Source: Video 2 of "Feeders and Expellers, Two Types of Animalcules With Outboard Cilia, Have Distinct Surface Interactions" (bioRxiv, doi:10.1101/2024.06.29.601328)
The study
The authors film the rotifer Brachionus plicatilis (strain 5010/4), a multicellular animal about 210 µm long and 90 µm wide, and compare its flow fields and behaviour near solid walls with hydrodynamic models and with published data on the green alga Chlamydomonas. Beating cilia at the front end drive swimming; a swimming rotifer retracts its tail and looks like a prolate ellipsoid.

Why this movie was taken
It accompanies the part on how rotifers interact with a no-slip surface. Single brightfield panel, no fluorescent marker, no treatment stated. The paper describes these views as taken from below on an inverted microscope, with the upper coverslip of the chamber as the surface. 300 frames; the printed clock runs from 0.00 to 5.98 s, so about 0.02 s per frame. Scale bar 0.1 mm. The small dark specks are not identified; tracer particles were added for flow measurements, but whether they were used here is not stated.

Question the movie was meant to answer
How do the position, orientation and motion of a rotifer change over time when it swims close to a solid surface?

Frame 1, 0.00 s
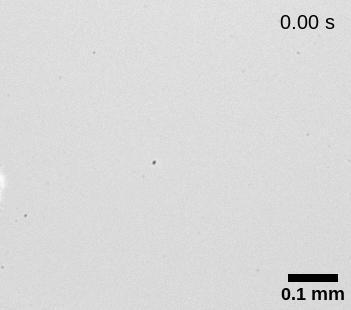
Brachionus plicatilis is a small multicellular animal that swims with the cilia of its corona, a ciliated crown at the front end. In rotifers generally, the coronal cilia beat in metachronal waves, drawing water and food particles toward the mouth and pulling the body forward, while a stiffened body wall, the lorica, keeps the trunk's shape. Muscles retract the foot (the "tail" here), leaving a smooth, elongated swimmer. At about 0.2 mm long, it moves where viscosity dominates or at least rivals inertia, so it coasts very little and its motion depends on continuous ciliary work.

A solid wall holds the adjacent water still, which alters the flow around the animal and can turn it or change its speed. Ciliary contact or a sensory response could also steer it. The movie asks which positions and orientations follow from a close approach to the coverslip.

For now the water is almost empty: no whole rotifer is in view, only unidentified specks. A bright, curved edge at the left border is probably the refractive margin of an animal about to enter, likely out of the focal plane. Its heading, its distance from the coverslip and its ciliary activity cannot yet be judged.

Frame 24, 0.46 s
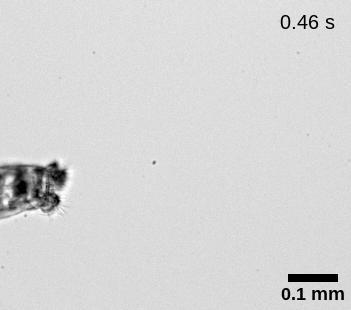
The rotifer swims corona-first into view, pulled along by its crown of cilia, and the bright edge seen earlier proves to be the margin of this advancing head. Fine cilia fringe the two coronal lobes; they are probably beating, though sampling every 0.02 s or slower is too coarse to follow their strokes. The front advances almost straight and evenly at about 0.3 mm/s, roughly 1.5 body lengths per second. At that speed and size the Reynolds number is below 0.1, so viscosity clearly dominates, and steady motion implies steady ciliary thrust.

The lorica outline behind the head widens smoothly, and the dark mass inside is probably the mastax or gut. The visible trunk lies nearly flat in the image plane, so the animal travels roughly parallel to the coverslip, but its distance from the glass and any slight tilt remain unknown. A speck beside the passing corona stays put, so it is probably stuck to a surface and cannot report the ciliary flow.

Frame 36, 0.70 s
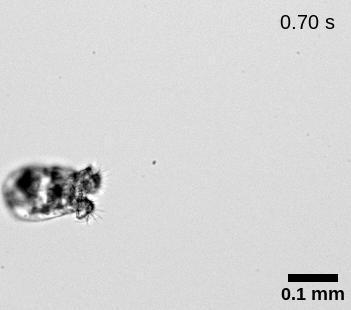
The rotifer keeps cruising corona-first, its cilia supplying nearly constant thrust against drag: the front still advances evenly at just under 0.3 mm/s, with a slight sideways drift. The whole animal is now in view, about 0.2 mm long with a smooth, rounded rear. No foot projects, as expected if muscles hold it retracted, which would reduce drag.

Cilia on the second coronal lobe come into sharper view while the rear margin remains blurred. The head is therefore probably pitching slightly or shifting in depth, perhaps with a small roll, and the body is not quite parallel to the focal plane. Without knowing where the coverslip sits relative to focus, this cannot show whether the head approaches the wall.

The second, larger dark mass near the rear is probably stomach or ovary with yolk gland; the forward one fits the mastax. The stationary speck shows through the trunk as the animal passes, so it lies at another depth or in the optics. No turn or slowing yet suggests a wall response.

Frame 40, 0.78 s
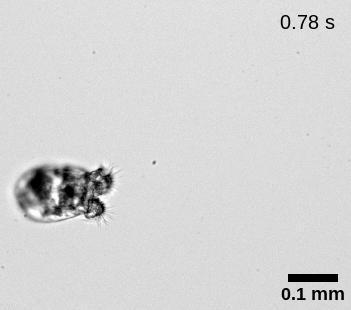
The rotifer keeps cruising on steady ciliary thrust. Head and rear advance together at about 0.3 mm/s, the body stays about 0.2 mm long, and its heading hardly changes, so thrust and drag remain balanced with no measurable turn or contraction.

The change is at the corona: cilia on the lobe that was blurrier now sharpen, while the other lobe's stay distinct and the rear remains soft. That lobe has probably moved toward the focal plane through a slight roll or pitch, or a movement of the head itself. The dark organs keep their arrangement, arguing against a large roll of the trunk. Rotifers in open water often roll as they swim along helical paths; the near absence of rolling here could reflect the wall, but 0.08 s is too short to tell.

The ciliary fringe differs from frame to frame, as beating would produce, although focus changes contribute. Distance from the coverslip remains unknown.

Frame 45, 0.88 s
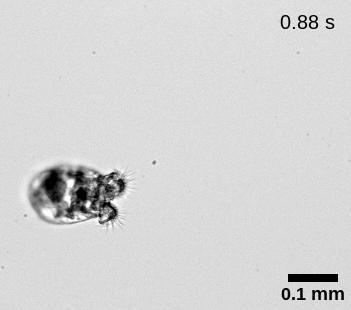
The rotifer keeps its forward pace but is probably beginning a slight turn toward the side of the smaller-looking coronal lobe. Both ends advance at about 0.26 mm/s with body length unchanged, so ciliary thrust continues without a contraction. The head shifts sideways about twice as far as the rear and the forward dark organ shifts with it, suggesting that the whole body yaws by only a few degrees rather than the head bending alone.

Slightly unequal thrust from the two lobes could produce this, as could one phase of a shallow helical path. A flat wall alone would not favour left or right for a symmetrical swimmer, so this turn is weak evidence for wall steering. The smaller-looking lobe gradually shows a clearer, cup-like rim, consistent with a slight roll or a movement of the lobe.

The stationary speck emerges behind the trunk in the same place, undisturbed by the passing animal, which strengthens the view that it is stuck to a surface.

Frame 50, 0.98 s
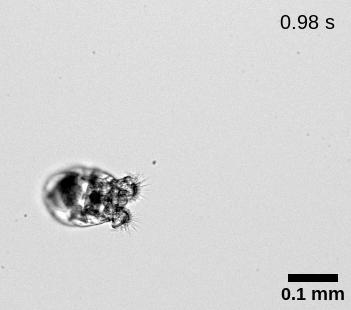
The rotifer keeps swimming on steady ciliary thrust while its body slowly reorients, now probably in depth as well as in the image plane. The rear advances at about 0.3 mm/s and the corona slightly slower, about 0.26 mm/s, so the animal looks 2–3% shorter. The gap between the large posterior organ and the presumed mastax also narrows. Slight pitching of the long axis would foreshorten the body this way, although a small roll or mild muscular shortening could contribute.

Rounded tissue between the two coronal lobes gradually becomes distinct, and the rear outline sharpens a little, both consistent with a change in tilt or roll. The organs keep their order but shift relative to one another, so the earlier argument against trunk roll still excludes only a large one.

The head again drifts sideways more than the rear, extending the slight yaw. Whether the tilt is toward or away from the coverslip, and whether the wall causes it, remains unresolved.

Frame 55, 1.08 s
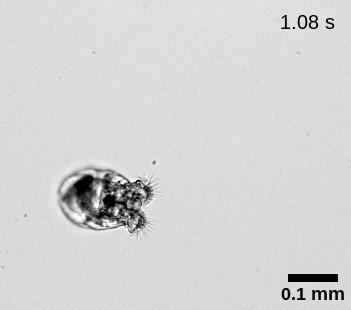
The rotifer is probably rolling slowly about its long axis while its cilia keep driving it forward. The posterior dark organ shifts toward one flank of the lorica and becomes more compact, the bright gap ahead of it tilts and narrows, and the anterior margin on that flank sharpens. Such a coordinated change fits a trunk turning to present a new aspect, although gut movement could reshape the organ too.

The corona points the same way: the smaller-looking lobe catches up with its partner and the two look more alike. The continuing slight yaw alone would make that lobe lag, so roll combined with tilt, or muscular movement of the lobe, is more likely. The rear still advances at about 0.3 mm/s and the body foreshortens by another 1–2%, hinting at further pitch.

The near absence of rolling suggested at 0.78 s therefore no longer holds. Slow roll with slight yaw fits a shallow helical path, so no wall effect is needed to explain it.

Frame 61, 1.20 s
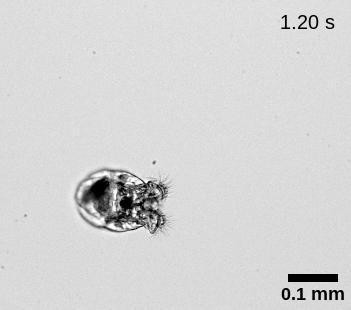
The rotifer keeps swimming forward on its ciliary thrust, and its corona is probably tilting further out of the image plane. The rear and the presumed mastax advance together at about 0.28 mm/s, while the tips of the coronal cilia advance more slowly. The small loss of apparent length therefore lies mainly in the head and its ciliary fringe, so the whole-body pitch suggested earlier cannot account for it alone. Tilting or slight muscular retraction of the corona fits better, although defocus or beat phase could also make the cilia look shorter.

The tissue between the lobes blurs and one lobe shows a clearer, wedge-like flank, while the lorica's anterior margins become crisper. This favours a changing aspect of the head and perhaps continued slow roll. The yaw has nearly stopped: trunk and mastax drift sideways together by similar small amounts. Nothing yet shows contact with the coverslip, and whether the corona tips toward it is unknown.

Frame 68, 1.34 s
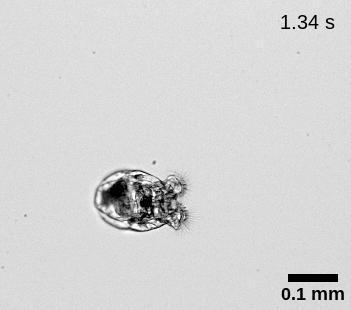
The rotifer keeps cruising on steady ciliary thrust while its corona changes aspect and its path begins to bend. Rear and mastax still advance together at about 0.28 mm/s, and the apparent length holds near 0.2 mm, so the foreshortening of the last few tenths of a second has paused and the corona is not being progressively withdrawn.

The lobe opposite the wedge-like one opens over several frames into a rounded, cup-like rim and moves about 10 µm outward, and its partner shifts the same way by a little less. The animal's sideways drift, until now about 8° toward the wedge-like lobe, stops, so its course swings several degrees toward the cup-like lobe although the trunk axis hardly yaws. A small bend or twist of the flexible head, probably muscular, could redirect thrust this way; the next phase of a shallow helical path would look much the same. Roll probably contributes: the rear margin sharpens and the posterior organ looks paler and more mottled on one side.

Steady speed gives no sign of collision with the coverslip.

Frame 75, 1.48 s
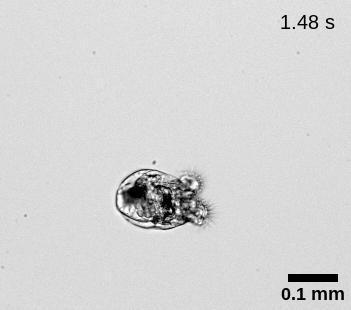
The rotifer keeps cruising on steady ciliary thrust at about 0.3 mm/s while it probably rolls further and works its way through depth, corona first. Sharp focus has passed from the corona, crispest near 1.0 s, to the rear margin, which is now much crisper. The lobe that looked dark with a bright rim on entry is now pale-centred, as expected if it has crossed the focal plane. Both ends therefore probably move in the same depth direction on an inclined path, with the corona leading, rather than seesawing about a fixed centre. Changing aspect also alters the lobe, so this is an inference, and focus alone does not say which side the coverslip lies on.

The corona becomes skewed: the wedge-like lobe keeps pace and shifts inward, while the cup-like lobe falls about 8 µm behind. Roll gains support, because the mastax changes from a compact spot to a transverse bar, the posterior organ becomes more compact and the lorica narrows by a few percent. The path now drifts a few degrees toward the cup-like lobe, still without a clear yaw of the trunk, as a bent head or a helical path could produce. The steady speed gives no sign of contact.

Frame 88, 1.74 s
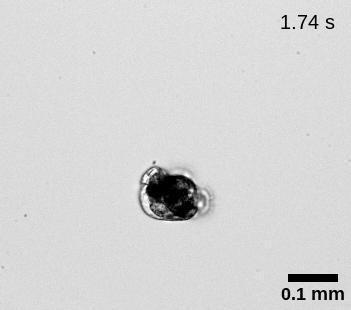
The rotifer abruptly stops cruising flat and pitches its long axis steeply out of the image plane. Until about 1.56 s both ends still advance at nearly 0.3 mm/s. Then the corona stalls and its projection draws back, while the rear creeps on at roughly half speed, so apparent length falls from about 0.20 to 0.15 mm by 1.74 s. The coronal lobes blur into pale-centred halos while the rear lorica stays sharp, and the mastax and posterior organ merge into one dense mass, as expected when light crosses more tissue along a tilting trunk.

The lobes keep losing focus in the sense they had already taken, so the corona probably swings further toward the side it was leading to in depth, while the rear stays near the focal plane. Since the coverslip is the surface under study, this is probably a turn to face it, although the glass is not seen. Muscular retraction of the corona may add to the shortening, but the defocused lobes still protrude from the trunk. Slower in-plane travel need not mean weaker ciliary thrust, since part of the motion may now be in depth.

So fast a turn fits a shallow helix poorly. Wall-induced flow, ciliary contact or an active turn could each drive it.

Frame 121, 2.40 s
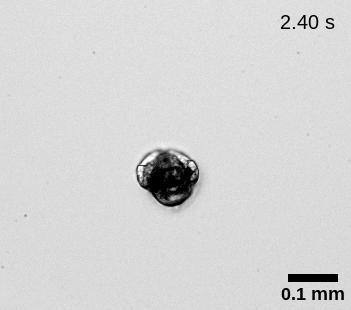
The rotifer finishes its pitch and stays nearly end-on, with its long axis close to perpendicular to the image plane. Its outline shrinks to roughly 0.11–0.12 mm by 1.84 s and stays compact; muscular retraction alone could hardly shorten the stiff lorica this much.

In-plane travel falls to about 0.06 mm/s, yet the body margins remain similarly sharp for over half a second. At its earlier speed it would have moved about 0.17 mm in depth, so its advance is probably blocked. The rear stayed in focus as the corona swung out of it, and a front-pulled animal can press only its front against a barrier, so the corona most likely faces the coverslip, though it is hidden behind the trunk.

The paired pale flanks turn by roughly 40° around the body between 1.86 and 2.40 s, at a fairly steady 70° per second. This is roll about the long axis, so ciliary torque probably continues. In hydrodynamic models, front-propelled "pullers" tend to settle perpendicular to a wall, facing it only if the puller is strong enough (PMC10300678). This posture fits that, but ciliary contact or active steering could also produce it.

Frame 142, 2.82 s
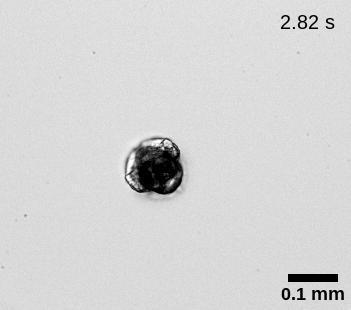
The rotifer holds its end-on posture and spins about its long axis, with its cilia presumably still supplying thrust and torque. Its pale flanks turn together by about 35° in 0.42 s, fastest until about 2.6 s at over 100° per second and then at roughly 55° per second. The flanks keep their spacing as they turn, so this is rigid roll rather than the trunk changing shape. Viscosity would stop a coasting body almost at once, so the torque must be ongoing, and its strength or the drag on it must fluctuate.

The outline becomes slightly rounder, about 0.115 mm across, and stays sharp, which strengthens the case that advance in depth is blocked. The body meanwhile slides sideways at about 0.08 mm/s, roughly away from its bulging darker side. A small residual tilt of the axis could direct some thrust along the wall, as could uneven pull between coronal lobes. Passive drift is less likely, since the specks stay put, although they may be stuck. The corona, if it faces the coverslip as suspected, stays hidden behind the trunk.

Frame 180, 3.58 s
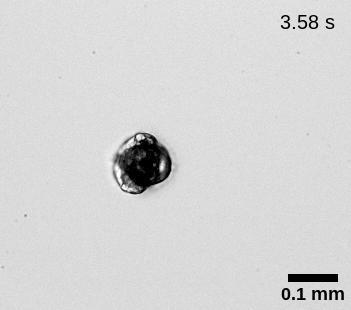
The rotifer stays end-on, but its spin and sideways slide both weaken. Its pale flanks and their clear rounded corners turn together by about 33°, averaging some 43° per second, half the earlier rate. The spin starts near 55° per second, dips around 3.2 s and is only about 30° per second by the end. With negligible coasting, this slowing means that ciliary torque has fallen or rotational drag has risen. Uneven coronal beating could cause the former, and a closer fit of the corona to the glass the latter.

The slide averages about 0.035 mm/s, less than half its earlier rate, with a near halt from about 3.1 to 3.4 s that overlaps the dip in spin. Its direction swings the same way as the body turns, as a body-fixed tilt or uneven lobe thrust would produce.

The outline stays sharp and about 0.12 mm across, so the posture is stable for well over a second without visible escape. That favours a self-maintaining, wall-facing state over a passing manoeuvre, although the hidden corona is never seen against the coverslip.

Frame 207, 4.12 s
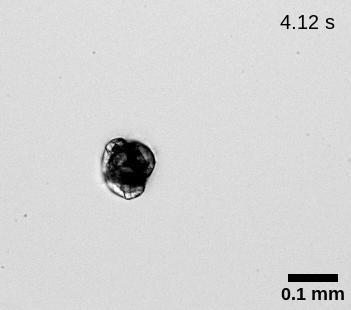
The rotifer stays end-on to the glass, and its spin and slide recover, so the weakening by 3.58 s was a fluctuation rather than the animal settling. The pale flanks turn together by another 37° or so in the same sense, at roughly 70° per second. A progressively tighter fit to the coverslip would have slowed the spin further, so uneven coronal beating, or small changes in tilt or gap, explains the variation better.

The body slides about 30 µm at roughly 0.05 mm/s, still broadly away from its bulging dark side. Its path bends in the same sense as the spin, supporting a driving asymmetry carried by the body, such as a tilted axis or unequal lobe thrust.

The outline narrows by about 6% across the bulging side while the flank-to-flank span holds. The bright strip there fades and paler patches emerge inside the dark organs, probably through a small change in tilt, although gut movement or muscle contraction could contribute. The margins remain sharp, with no visible escape.

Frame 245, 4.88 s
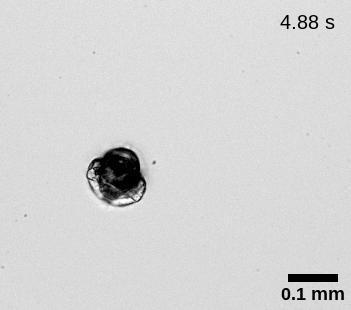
The rotifer keeps spinning end-on while sliding along the glass, and its two motions now vary together. The pale flanks turn by about 40–45° in the same sense, and the body slides about 30 µm at 0.04 mm/s. Spin and slide both slow sharply around 4.4–4.5 s, then recover, with spin reaching about 70° per second. A shared dip suggests a common cause, probably a brief drop in coronal beating or a change in tilt or gap.

After the dip, the slide bends in the same sense as the spin and by a similar or slightly larger angle, still leading away from the dark bulge. This strengthens the case for an asymmetry carried by the body, such as a tilted axis or unequal lobe thrust.

The pale margin opposite the bulge broadens as the organs shift, consistent with slight retilting. A speck uncovered beside the animal stays put, so it is probably stuck and reports no flow. The sharp margins still show no escape, but which end faces the coverslip remains unseen.

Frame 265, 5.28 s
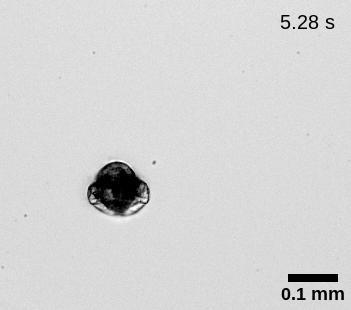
The rotifer stays end-on and keeps spinning, without the stall seen around 4.4 s, and it now slides almost twice as fast along the glass. The pale flanks turn together by about 25–28° in the same sense, some 65° per second, while the body travels about 27 µm at nearly 0.07 mm/s, up from about 0.04, and still leads broadly away from the dark bulge. The earlier average includes the stall, so part of this rise is simply recovery. The path bends with the spin by a similar angle, as a body-fixed asymmetry would produce.

The animal's outline shortens by roughly 10% along the bulge axis while the flank span holds. The dark organs crowd over the pale margin, reversing the broadening at 4.88 s. The long axis is probably returning toward perpendicular, although gut movement or muscle contraction could contribute. If so, the slide should weaken if tilt alone drove it; it strengthens, which modestly favours unequal lobe thrust. Part of the bulge's late advance may be this change of projection. The posture therefore wobbles but persists, with no visible escape.

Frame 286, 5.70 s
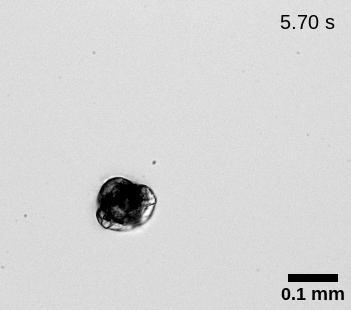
The rotifer stays end-on, and both its spin and its slide along the glass continue almost unchanged, so coronal torque and the share of thrust directed along the wall are probably holding steady. Its flanks turn together by about 27–28° in the same sense, near 65° per second and without a stall, while the body travels about 30 µm at roughly 0.07 mm/s, much as in the previous 0.4 s.

The slide's heading swings with the spin: measured against the body's own flanks, its direction stays nearly constant, broadly away from the dark bulge. This is what an asymmetry carried by the body would produce, whether unequal pull from the two coronal lobes or a small, persistent tilt. Meanwhile one flank becomes more prominent while the other tucks in beside the dark bulge, which suggests that the long axis is tilting slightly toward a flank. The slide neither speeds up nor clearly leaves its body-fixed direction as this happens, so this small tilt does not seem to control it. The wobbling posture persists without escape.

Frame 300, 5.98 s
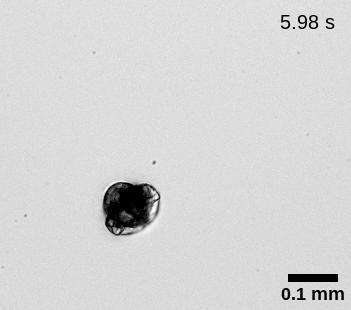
The rotifer ends the recording still end-on and spinning, but the slide that had held near 0.07 mm/s for about 0.8 s now weakens. Its flanks turn together by about 15° in the same sense, near 50° per second throughout. The body slides only about 13 µm, close to 0.05 mm/s overall, slowest until about 5.84 s and then partly recovering, still broadly away from the dark bulge. One flank stays prominent with its partner tucked in, so tilt alone does not easily explain the slower slide; fluctuating coronal-lobe thrust or a changing gap to the glass probably contributes.

Over the movie, this animal cruises nearly flat at 0.3 mm/s, pitches within about 0.3 s, then holds end-on for some 4 s, turning roughly 255° in one sense. It wanders slowly, in a direction that swings round with its body. Such persistence fits a puller held facing the wall by its own thrust and flow, but ciliary contact or active steering is not excluded, and the corona is never seen against the coverslip.

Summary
*Brachionus plicatilis* swims with the cilia of its corona, which pull the body forward from the front. At this size viscosity dominates, so sustained motion needs continuing ciliary thrust. The animal enters corona-first and cruises nearly flat at about 0.3 mm/s until about 1.56 s, with its foot retracted, its course bending gently and its body probably rolling slowly. Sharp focus passes from the corona, near 1.0 s, to the rear, near 1.56 s, so the animal is probably also moving through depth with its corona leading. It then pitches: its projected length falls from about 0.20 mm to 0.15 mm by 1.74 s and to a compact 0.11–0.12 mm by 1.84 s.

It stays end-on until the recording ends at 5.98 s, turning about 255° in one sense and wandering at roughly 0.03–0.08 mm/s. Spin and slide fluctuate but continue, so the cilia are probably still beating. In models, front-propelled "pullers" settle perpendicular to a wall, facing it if strong enough (PMC10300678), and the posture fits this. Ciliary contact or active steering could also produce it.

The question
The movie answers this partly. For one animal, it clearly shows the in-plane changes: nearly straight, nearly flat swimming (0.98 and 1.48 s), a pitch out of plane (1.56–1.84 s), then persistent end-on spinning with a slow, curving slide (4.12 and 5.98 s). The rotifer stops cruising and does not escape during the next 4 s. In the study's wider-field Video 3, slow rotifers likewise look compact and fast ones elongated, and some halt for seconds and leave again, so the state seems common and reversible.

The gap to the coverslip is not measured. Sharp margins suggest that advance in depth is blocked, and the rear stayed in focus as the corona swung out of it, so the corona probably faces the glass, but contact is never seen. The cause of the turn also stays open, because there is no flow measurement or comparison away from a wall.

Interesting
1. The end-on body always spins in one sense, which suggests a ciliary torque with fixed handedness. I am confident of the spin here, but not that it is general. Scoring many animals at upper and lower walls, with image mirroring checked, would test it.

2. The slide swings round with the spin: while the body turns about 220°, the heading turns about 200°, staying within some 20° of one direction fixed in the body. An asymmetry carried by the body, such as unequal lobe thrust or a tilted axis, probably steers it; I am fairly confident of this for one animal, but not of which asymmetry it is. Tracking pose from the side and below while filming both lobes at high speed would separate them.

3. The corona changes aspect at about 1.34 s as the path bends, before the pitch, and spin and slide dip together near 4.4 s. Both could reflect muscular control of the head or neural control of cilia. Confidence is low, since roll, tilt or gap changes could explain them, and a review lists no known innervation of rotifer ciliary bands (PMC7017327). High-speed ciliary imaging, with muscle relaxants or serotonergic drugs at doses that spare swimming, could test this.

